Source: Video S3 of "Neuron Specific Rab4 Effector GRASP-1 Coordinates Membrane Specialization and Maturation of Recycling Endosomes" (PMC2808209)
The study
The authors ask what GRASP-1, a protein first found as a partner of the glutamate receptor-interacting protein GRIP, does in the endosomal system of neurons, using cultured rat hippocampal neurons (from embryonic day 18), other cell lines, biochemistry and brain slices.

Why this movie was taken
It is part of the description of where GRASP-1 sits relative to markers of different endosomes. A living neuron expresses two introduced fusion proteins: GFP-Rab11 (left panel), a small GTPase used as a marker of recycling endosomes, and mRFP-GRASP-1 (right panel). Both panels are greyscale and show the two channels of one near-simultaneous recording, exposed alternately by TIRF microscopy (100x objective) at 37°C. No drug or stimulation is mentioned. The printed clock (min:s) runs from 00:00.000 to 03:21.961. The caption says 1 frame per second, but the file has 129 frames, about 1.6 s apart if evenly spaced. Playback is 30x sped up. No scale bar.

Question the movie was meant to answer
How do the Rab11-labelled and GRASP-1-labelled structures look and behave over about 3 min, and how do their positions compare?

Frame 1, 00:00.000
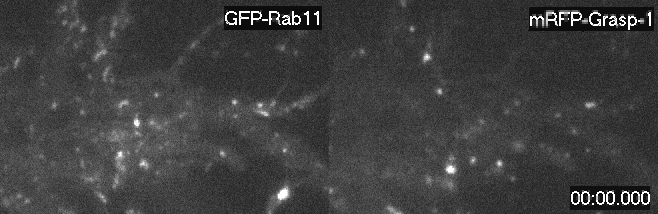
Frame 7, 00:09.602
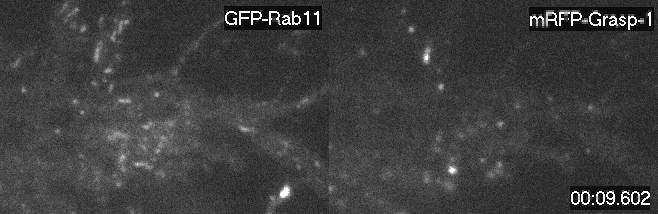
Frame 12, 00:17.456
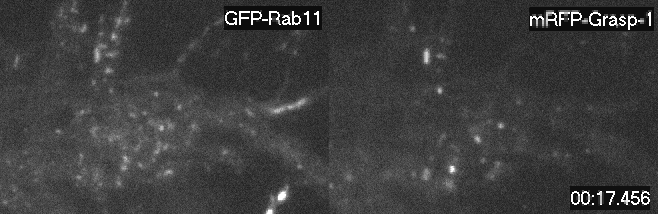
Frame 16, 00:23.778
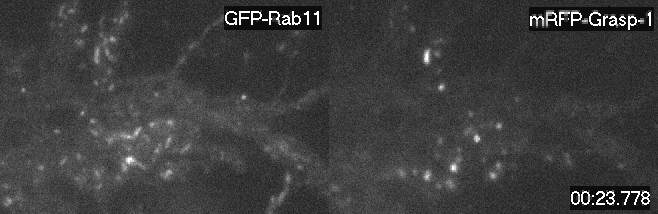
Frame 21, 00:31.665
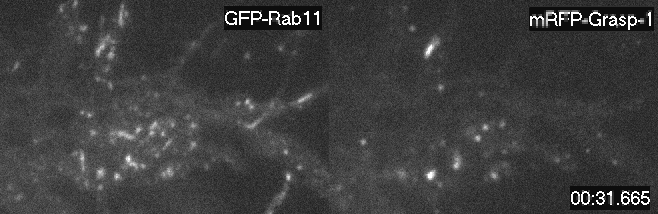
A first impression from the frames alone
A long-held Rab11 punctum site becomes a rod site, empties, and is later reoccupied, without visible GRASP-1. Seen: a small Rab11 punctum stays at almost exactly one place for about the first 46 s. A short body is there at 0:57 to 1:08 and the oblique rod at 1:14 to 1:25. The spot is empty by 1:27, and puncta are seen at or very near it again at 1:53 and 2:47. The GRASP-1 panel shows no clear partner in the sampled frames. Earlier notes treated the rod as a separate carrier. Inference: this may be a fixed docking or tubule-forming site on the adherent membrane, such as a microtubule end, exocyst patch or contact site, that does not need concentrated GRASP-1. Chance revisits in a crowded field are the main alternative.

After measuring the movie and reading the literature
Recycling vesicles keep returning to one spot
In one movie of one neuron, a small spot near the cell surface was occupied five separate times by Rab11-marked carriers, including a 46-second dot and a 32-second rod, but other spots in the same cell are revisited about as often, so nothing shows that it is a special docking site.

The test that would show a docking site, a tethering or fusion marker in more cells, cannot be run here; and the track explanation I first favoured failed for the two longest stays. What remains is one spot, in one cell, in one movie.

The described sequence is real. A diffraction-sized Rab11 punctum sits nearly still for frames 1-30 and is gone at 31. A brighter body appears in a single frame at 35, 4-5 px to the left, turns, brightens and lengthens into the oblique rod, and is lost between frames 55 and 56. The spot is then empty at threshold until 72, and three shorter occupancies follow, five in all. That count is three if a looser threshold and gap rule are used. The punctum was not seen to become the rod.

Whether the place is special depends on the comparison. In its own sparse neighbourhood none of 806 points is occupied as long. Across the soma it is ordinary to mildly unusual: 5-6% of Rab11-visited points do as well, 11 of 138 separated positions have at least five stays, and the whole-soma clustering test loses significance when the radius rises from 3 to 4 or 5 px. The first reader's refutation test is therefore split and leans against a special site.

A line of Rab11 signal runs down from the spot in the later part of the movie. It is clear at frames 85-104, when the spot itself is largely empty, and marginal at 72-84; it is not above null at 1-71 or 105-129. Carriers moving along a track may explain the visits at 72-88. They do not explain the punctum or rod. Microtubules are inferred, not seen.

The GRASP-1 claim holds for the long-held punctum and needs one correction. With a null matched to the way the site was measured, a weak GRASP-1 signal is established only on the rod at frames 42-53 (0 of 612); four other epochs are suggestive and do not survive correction. The rod's red-to-green ratio is within the range of other bright Rab11 objects, so faint bleed-through is not fully excluded. The paper already states that moving Rab11 tubules overlap GRASP-1 only transiently. Low GRASP-1 also occurs at several other revisited sites.

There is no independent Rab11 movie: S4 is a crop of this recording without the site. None of the seven figures opened shows repeated occupancy. Reused surface sites are known for RAB6 carriers, and Rab11-exocyst tethering is known. I read this as ordinary, mixed carrier traffic at a locally favoured spot, at about even odds.

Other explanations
(1) Microtubule end or turning point serving all five occupancies. For: line signal at 72-104. Against: fails at 1-55. About 0.2.
(2) A true fixed tethering, docking or fusion site (exocyst patch, adhesion, ER contact). For: 0.3 px immobility over frames 1-20, rod turning in place, five occupancies. Against: occupants 4-5 px apart, whole-soma comparison ordinary, no spread when the rod vanishes (centre-minus-ring 31.6 to 4.8 in one frame). The last is weak evidence: Rab11 is a poor fusion reporter and frames are 1.6 s apart. No tethering or fusion marker was recorded, so the needed test cannot be run. About 0.15.
(3) One endosome dipping in and out of the evanescent field. For: sudden appearances and losses. Against: change of shape and position. About 0.12.
(4) Artefact. Against: drift under 1 px, no repeated frames, object diffraction-sized and disappears. About 0.03.

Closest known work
PMC2808209 (source, passages read): low or transient GRASP-1 on moving Rab11 tubules; same recording. Site reuse not reported.
PMC6605799 (opened, passages read), nearest for site reuse: RAB6 carriers use privileged tracks to exocytic hotspots beside focal adhesions. Differs: HeLa, post-Golgi carriers without RAB11, fusion measured over many events.
PMC3423385 (opened, passages read): GLUT4 fusion sites correlate with microtubules in adipocytes, by TIRF. Differs: cargo, cell, fusion reporter.
PMC4571095 (opened, passages read): Rab11 and exocyst tether recycling vesicles in HeLa. No site reuse in passages read.
PMC7873188 and PMC5482975 (abstract openings only): pausing at microtubule ends; size-dependent pausing.
Left as new: only a description of one spot in one neuron with five Rab11 occupancies.

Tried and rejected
Punctum becoming the rod: not supported (4-frame gap, 4-5 px offset); one object leaving and re-entering is not excluded. One track for all occupancies: failed at 1-55. GRASP-1 at 21-24, 54-55, 72-84 as established: withdrawn after the matched null. Eight visits: reduced to five. Bleaching as cause of fading: no global loss, and a second static punctum does not fade. Bright lower-right process as bleed-through standard: rejected, carries real and variable GRASP-1. Only hotspot in the cell: rejected. Absence of GRASP-1 as a distinguishing feature: rejected, since several other top revisited sites also have GRASP-1 in under 10% of frames. S4 as a repeat: rejected, same recording.

